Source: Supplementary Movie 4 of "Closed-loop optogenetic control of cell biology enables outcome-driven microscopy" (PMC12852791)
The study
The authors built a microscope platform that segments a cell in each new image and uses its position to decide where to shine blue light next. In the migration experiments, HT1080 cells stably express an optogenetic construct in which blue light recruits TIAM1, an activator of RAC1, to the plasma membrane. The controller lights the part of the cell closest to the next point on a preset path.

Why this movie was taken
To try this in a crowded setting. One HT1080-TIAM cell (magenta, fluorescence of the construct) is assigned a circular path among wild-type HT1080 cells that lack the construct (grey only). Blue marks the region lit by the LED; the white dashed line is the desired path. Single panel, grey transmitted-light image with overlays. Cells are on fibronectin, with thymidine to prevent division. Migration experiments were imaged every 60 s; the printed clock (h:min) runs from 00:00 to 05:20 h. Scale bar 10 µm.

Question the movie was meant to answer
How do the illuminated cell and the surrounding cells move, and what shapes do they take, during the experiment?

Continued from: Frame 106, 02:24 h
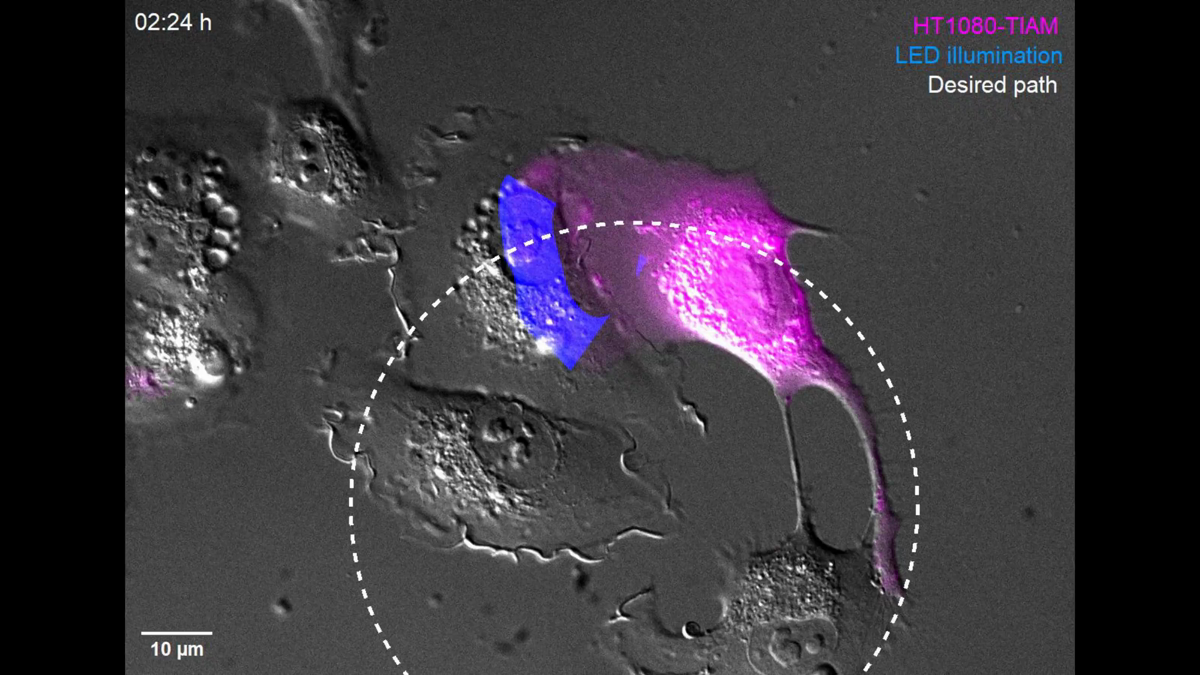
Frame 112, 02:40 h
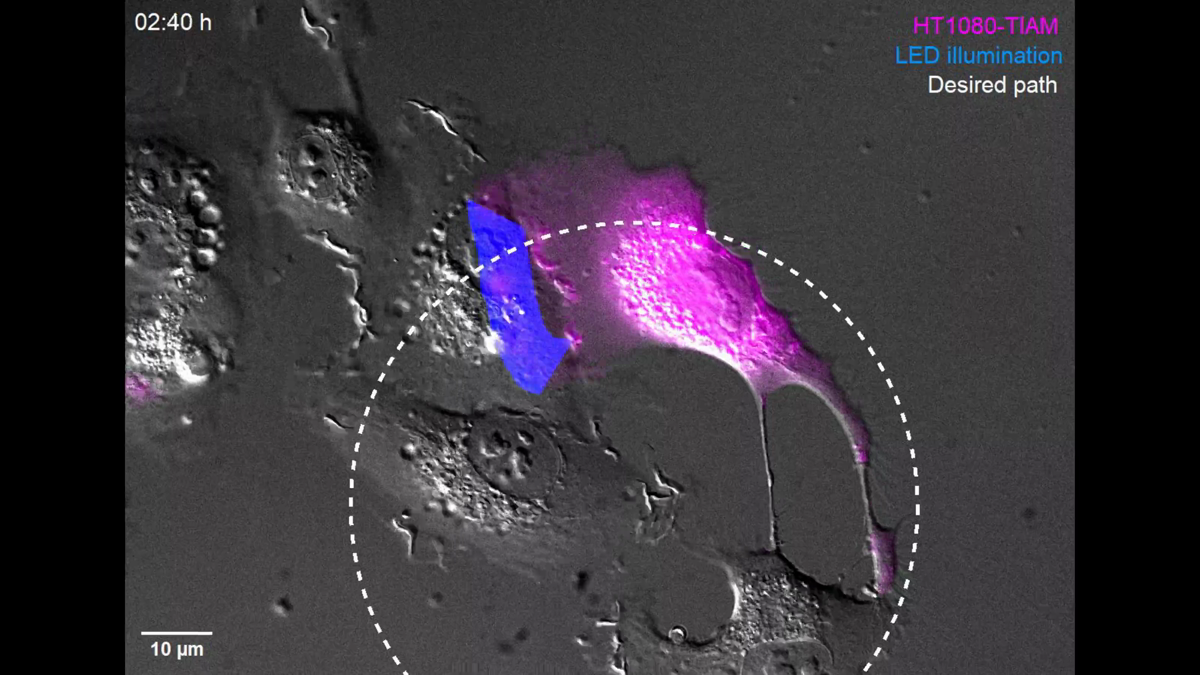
The HT1080-TIAM cell is following the arc mainly by releasing its outer side and drawing up its body. Its lit front advances about 4–6 µm in 16 min while the granular cytoplasm follows by a similar distance, so protrusion and contraction are now roughly matched. The unlit outer trailing corner withdraws about 10 µm, and its long retraction fibre is gone by 02:32. Construct-rich ruffles persist just behind the lit strip and move forward with it.

The tail is not releasing at its tip. Its middle thins to a thread, leaving a construct-containing bulb anchored beside the elongated neighbour. Cytoplasm has probably been drawn out of this segment under tension. The other tether still holds at about 22 µm, and that neighbour's margin is now concave between the two attachments, as expected if both pull on it.

The overlapped wild-type cell keeps pace, its granules advancing about 5–7 µm. Its presumed trailing edge withdraws from beyond the TIAM lamella by 02:32. The inner wild-type cell's nucleus shifts only about 2 µm as its ruffles fold into a clump.

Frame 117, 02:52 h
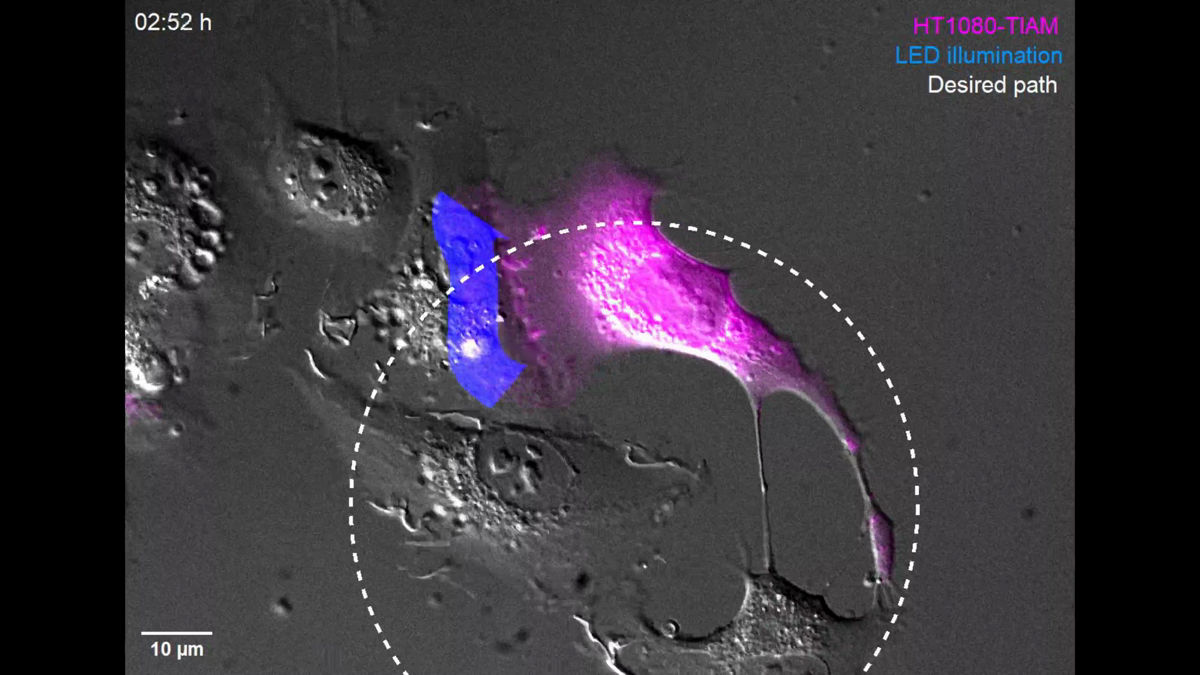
The HT1080-TIAM cell keeps following the arc, now with the inner side of its front leading. The inner lit corner advances about 7 µm in 12 min, the outer one about 4–5 µm, and the granular cytoplasm follows by a similar 4–5 µm. A rounded construct-containing lobe spreads from the inner corner, while construct-rich folds peak first near the outer half, then near the inner, and fade to a faint line. RAC1-driven ruffling is probably episodic even though light is sustained.

Tension shapes the unlit side: the outer trailing corner withdraws about 6 µm, leaving scalloped edges with small spikes where adhesions probably persist. The tail bulb creeps forward only about 2 µm, with fine fibres at its base, suggesting slow peeling. The tether lengthens to about 25 µm, mainly because the elongated neighbour's margin recedes.

The overlapped cell's granules advance about 3–5 µm, so the TIAM cell may be gaining on it. The inner wild-type cell extends a ruffled arm about 7 µm back into the circle, and its nucleus creeps about 3 µm toward that side.

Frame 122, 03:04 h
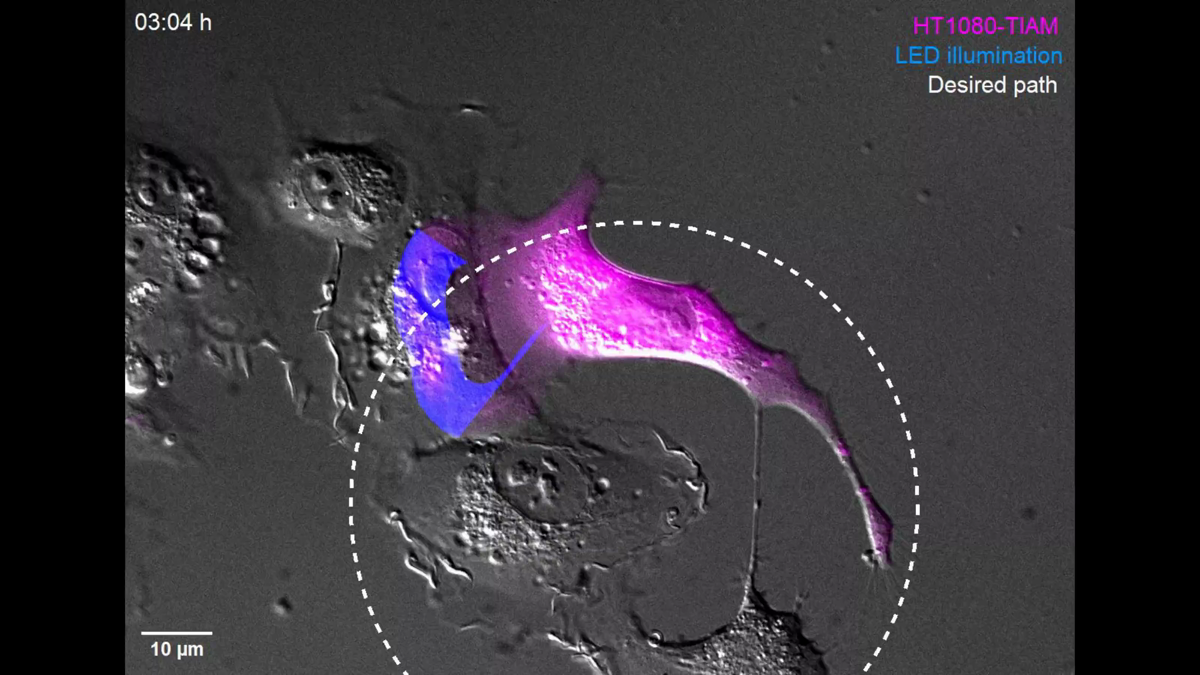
The HT1080-TIAM cell is turning inward again, with front, body and outer flank moving together. Its lit front and inner corner gain about 6 µm in 12 min, and the granular cytoplasm follows by about as much. The construct-rich folds behind the light shrink to one small ruffle near the inner corner and then vanish, while fainter patches show through the lit zone. The front still advances, so conspicuous ruffling is a poor measure of productive protrusion. The unlit outer corner is drawn along into a narrow spike behind a smooth concave edge, as expected if contraction pulls against a few remaining adhesions.

The elongated neighbour lets go around the bulb: its margin recedes and grows spiky, yet the bulb holds with fine fibres splayed beneath it. The substrate is therefore probably its main anchor. The other tether stays near 25 µm.

The overlapped cell's granules move only about 2–3 µm, so the TIAM front is gaining on it. The inner wild-type cell, now close to the inner corner, withdraws its far side and fans its arm into a rounded ruffled lamella pointing away. Its nucleus follows by about 3 µm, suggesting repolarisation, perhaps contact-driven.

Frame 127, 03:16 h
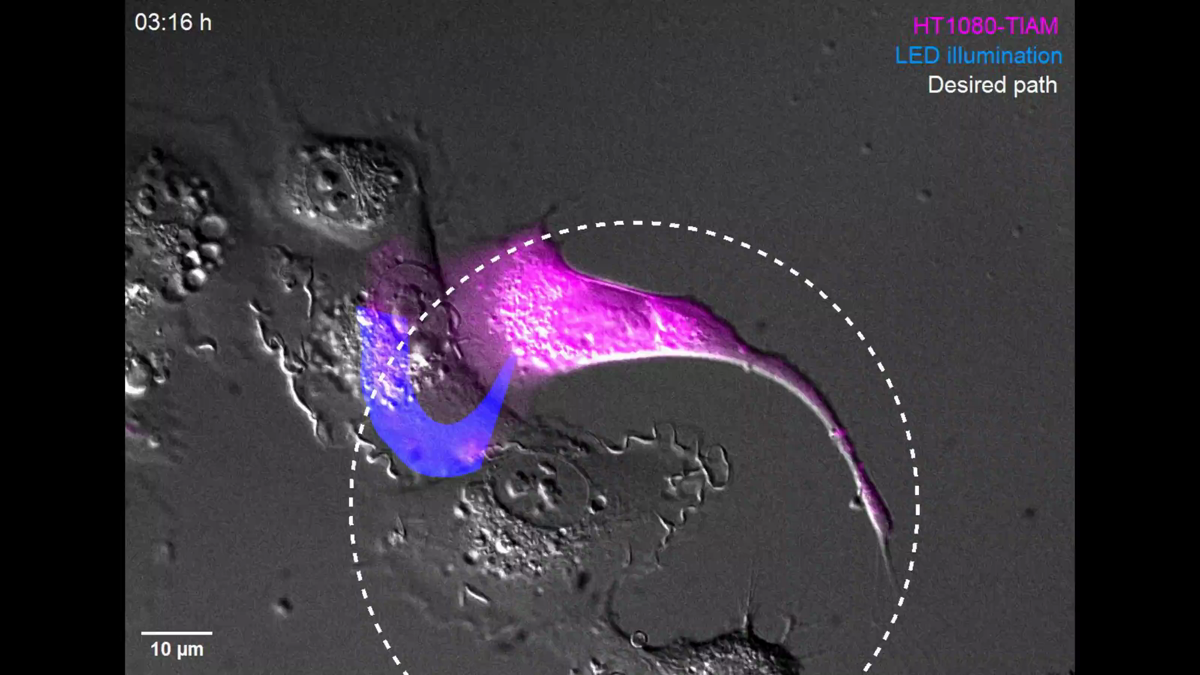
The HT1080-TIAM cell is steering inward along the arc while its rear finally loosens. As the light wraps around the inner corner, that corner gains about 6 µm in 12 min and the granular cytoplasm follows by about 7 µm, so protrusion and contraction stay coupled. The unlit outer spike draws in by about 8 µm to a blunt corner, probably as its last adhesions yield. The tail bulb narrows and slides forward about 3–4 µm, leaving a retraction fibre.

The long tether to the elongated neighbour thins by 03:12 and is gone by 03:16, so that link has finally failed; whether it snapped or detached is unclear.

The overlapped cell's granules and presumed trailing edge advance about 5 µm behind a ruffled lamella spreading ahead, so it is keeping pace again rather than being overtaken. The TIAM inner corner now appears to overlap the inner wild-type cell's margin near its nucleus. That cell still ruffles on its opposite side, but its nucleus moves only about 1 µm, so its apparent repolarisation has not become escape.

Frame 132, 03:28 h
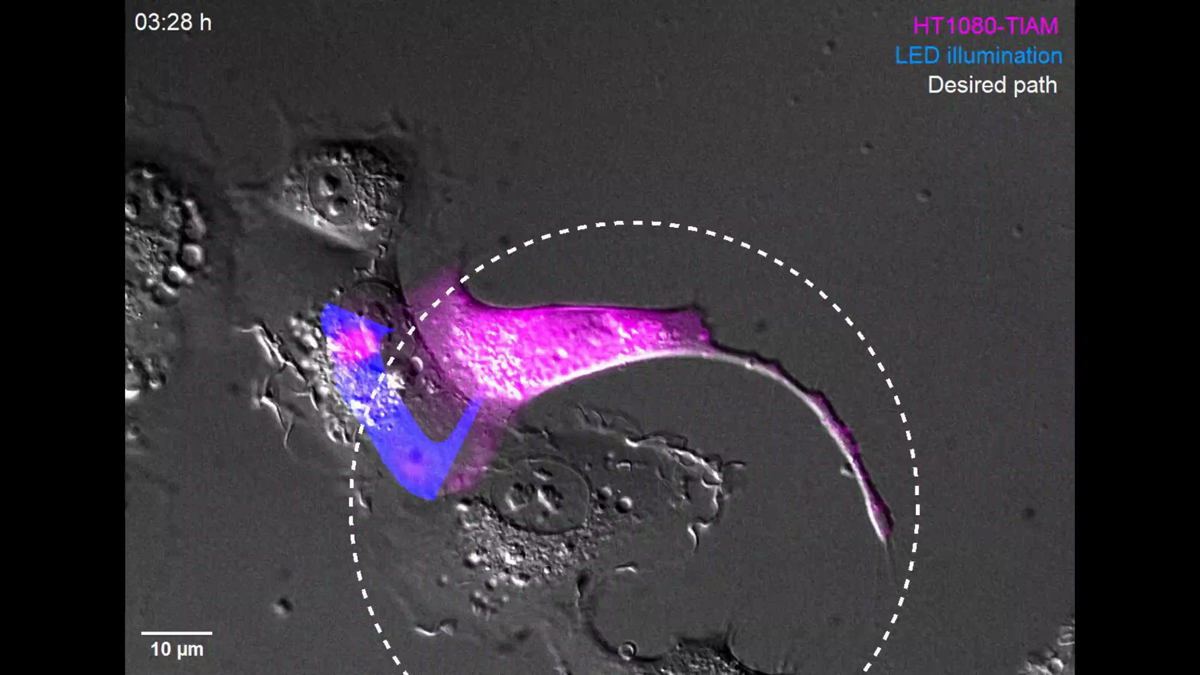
The HT1080-TIAM cell is drawing its body up behind a slower front. Its granular cytoplasm advances roughly 7–9 µm in 12 min and the unlit outer corner, blunt and no longer anchored by a spike, follows by over 10 µm, while the lit inner tip gains about 3 µm and the outer half about 5 µm. The lamella between front and body therefore shortens, as contraction outpaces protrusion. A bright construct-rich patch builds over the outer lit half, probably a RAC1-driven ruffle in the part of the lamella that overlaps the wild-type cell.

That cell's nucleus and presumed trailing edge advance about 4–5 µm, but its leading lamella folds back by 03:20, then re-extends with no clear net gain, so its body is closing on its own front. The TIAM inner lobe also reaches the inner wild-type cell's nucleus, which stays put despite ruffling.

The TIAM tail bulb hardly moves while the tail lengthens and thins, so the rear release suggested at 03:16 was only partial.

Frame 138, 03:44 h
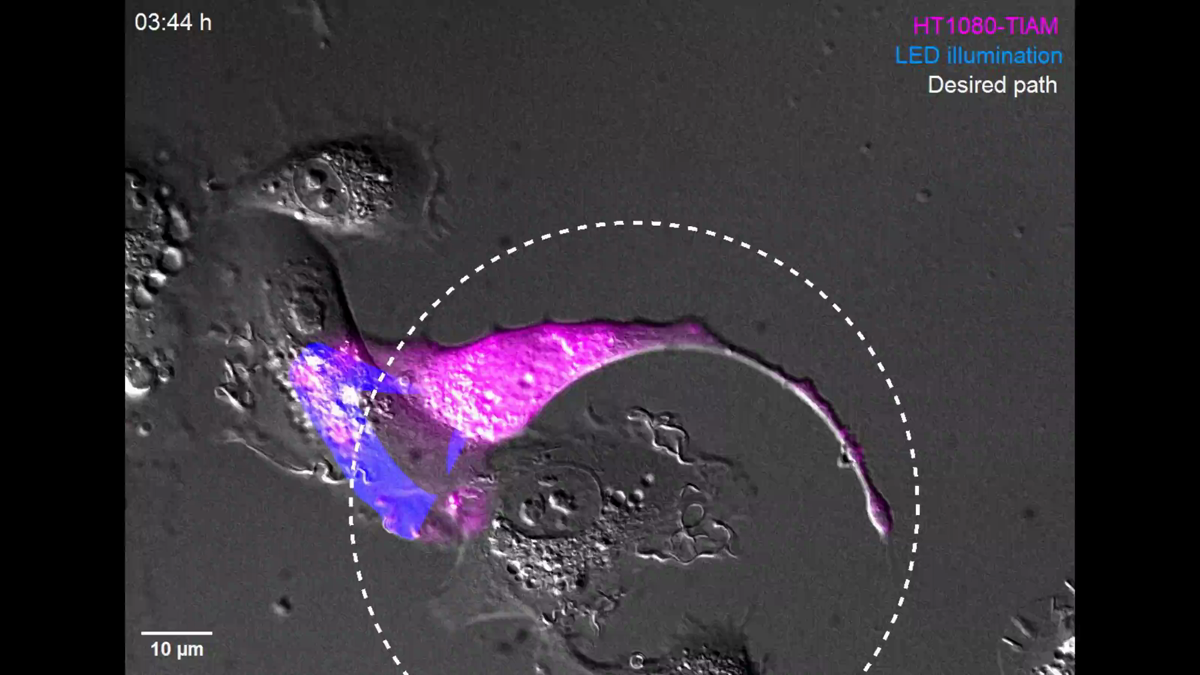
The HT1080-TIAM cell turns further inward as the overlapped wild-type cell moves out of its way. The TIAM inner tip gains about 6 µm in 16 min and the granular cytoplasm follows by about 7 µm, so protrusion and contraction are matched again. The construct-rich ruffle spreads outward over the wild-type nucleus by 03:36, partly beyond the light, then draws back as new folds build at the inner corner. The shift inward fits steering, although competition between protrusions could also cause it.

The overlapped cell's nucleus moves about 10 µm outward, leaving the route it had broadly followed, and its taut rear edge slides after it while its granules lag. It is probably crawling away, perhaps redirected by contact.

The inner wild-type cell's nucleus moves only about 2 µm beside the ruffling TIAM corner, while its far lamella crumples into folds. The TIAM tail bulb also stays anchored, while the unlit outer corner retracts into a scalloped edge.

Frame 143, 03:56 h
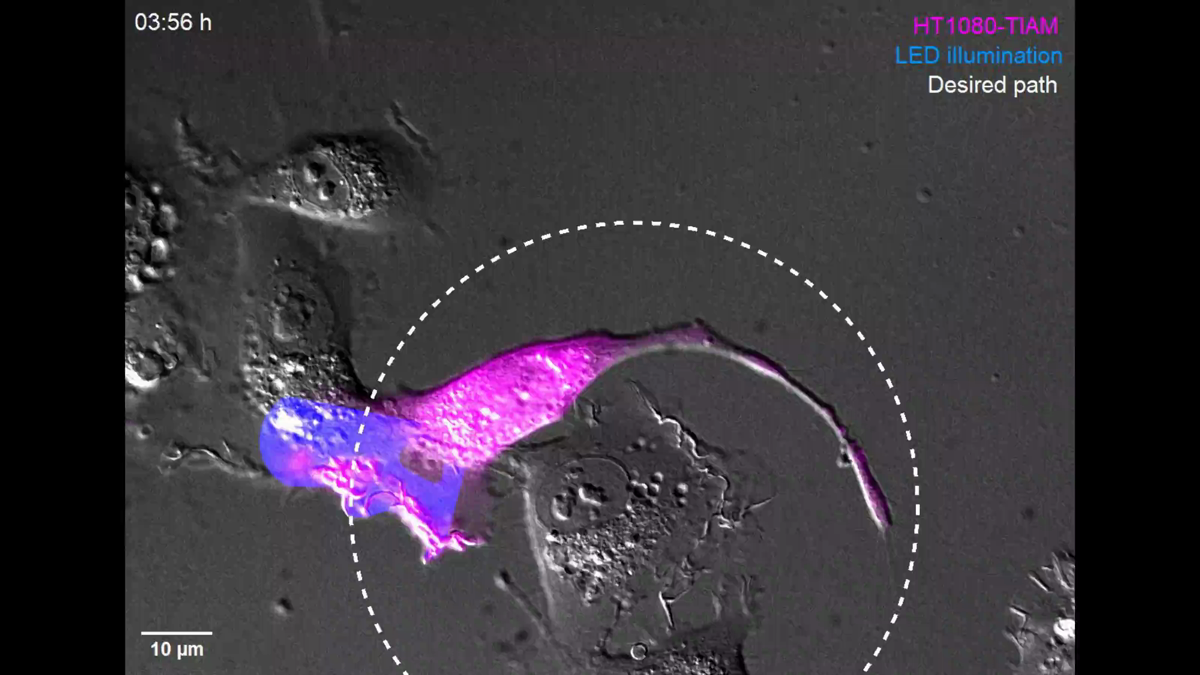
The inner wild-type cell is finally drawing away from the HT1080-TIAM cell. Its contact-side lamella withdraws by roughly 10–15 µm, mostly by 03:52, leaving a smooth concave edge and an open gap. Its nucleus, slow since 03:04, moves about 4–5 µm away as ruffles spread on the far side. This fits delayed contact-induced repolarisation. In other work, though, colliding HT1080 cells kept moving toward each other rather than being repelled (PMC6589087), so spontaneous repolarisation remains possible.

The HT1080-TIAM cell widens its front along the arc. Construct-rich folds start near the inner tip, then run along most of the free leading margin, consistent with RAC1-driven ruffling. The middle of the front gains about 7 µm, the folding inner tip only 3–5 µm. The unlit outer side draws in by a similar distance and its construct signal disappears from over the overlapped wild-type cell's granules, so the overlap shrinks. That cell's nucleus barely shifts while its granules catch up, so its outward departure has slowed.

The TIAM tail bulb narrows but holds, and rear release still lags.

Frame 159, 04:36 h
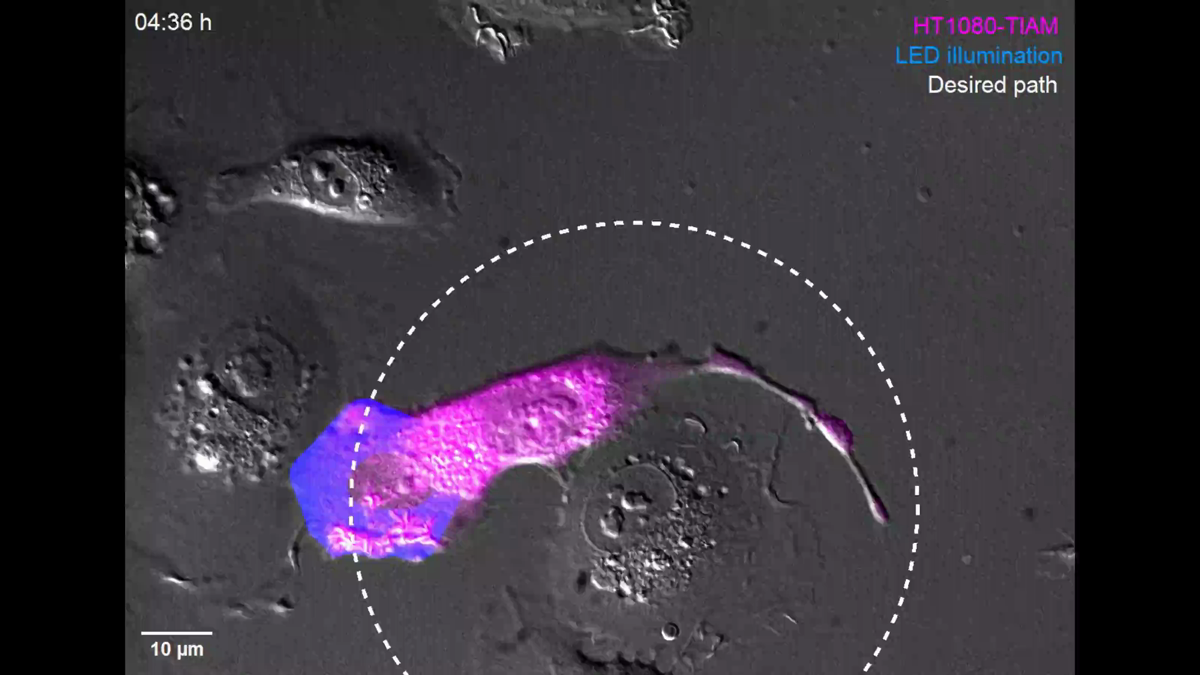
The HT1080-TIAM cell stalls: over 40 min its front makes almost no net progress and its nucleus shifts only about 4 µm, mostly sideways into the circle. Construct-rich folds sweep the lit margin and sharpen its outer corner by 04:16, but that corner then retracts. Granular cytoplasm fills much of the lamella by 04:28, as the cell's footprint falls from about 840 to 700 µm². RAC1-driven ruffling therefore continues without productive advance, perhaps because new lamella folds back or the anchored rear holds the cell. By 04:36 a thin lamella has re-formed and the granules have drawn back from it, so contraction compressed the front without carrying the body forward.

The overlapped wild-type cell resumes its departure: its nucleus moves about 10 µm and its granules clear the TIAM front as it flattens. The TIAM margin widens a few µm into the vacated space.

The inner wild-type cell's nucleus moves another 6–7 µm toward the middle of the circle. Its ruffles spread around it into a disc whose lamella reaches back toward the TIAM body, so it is no longer clearly polarised.

The TIAM tail straightens inward and its construct gathers into swellings, probably because tension thins the segments between them. Its tip stays anchored.

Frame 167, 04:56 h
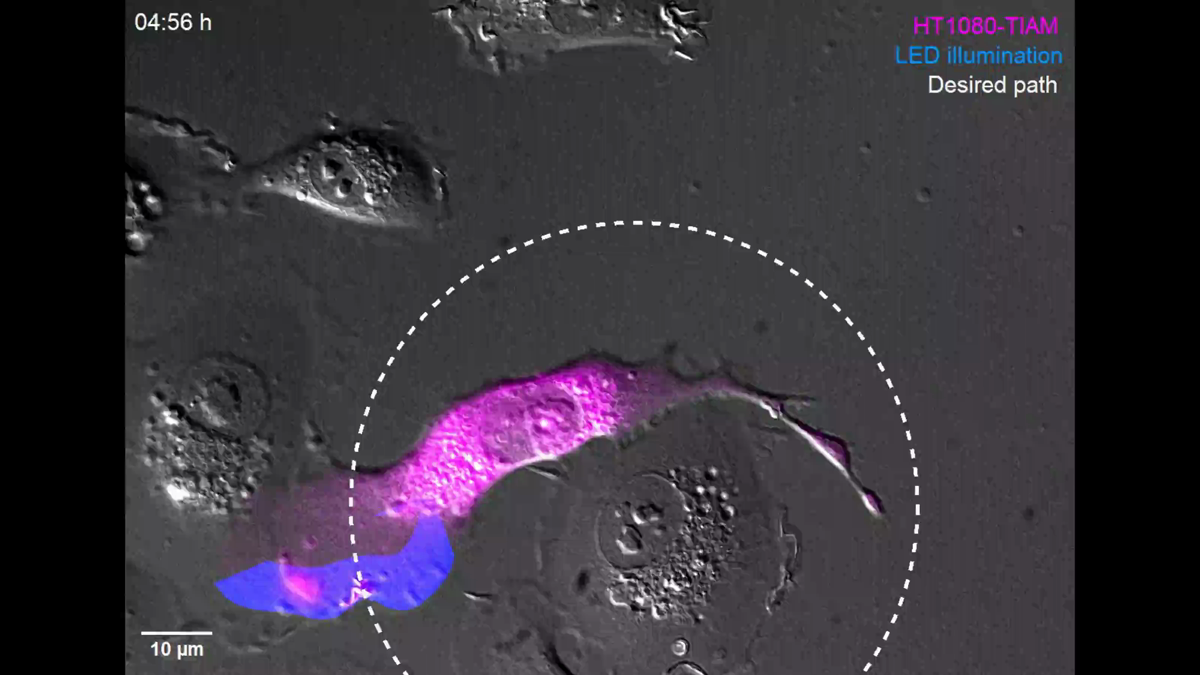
The HT1080-TIAM cell resumes protrusion and redirects its front. The leading margin advances about 8 µm and spreads about 10 µm outward, mostly by 04:52, while the nucleus hardly moves, so a thin lamella again separates front from body. Dense construct-rich folds give way to a narrow edge band and then patches, suggesting that RAC1-driven actin is producing flatter extension with less backward folding. This happens with the tail still attached, which weakens my 04:36 idea that the anchored rear held the front back.

The old outer corner withdraws about 9 µm into a smooth concave side after the light leaves it by 04:44. That timing fits steering, although the new front also spreads well outside the circle.

The departing overlapped cell's nucleus moves about 6 µm, now partly along the route, and the TIAM lamella reaches its granules again. The inner wild-type cell's nucleus shifts only about 3 µm amid scattered ruffles. The TIAM tail straightens inward, leaving short spurs, and its tip slips only 1–2 µm, so release is still slow.

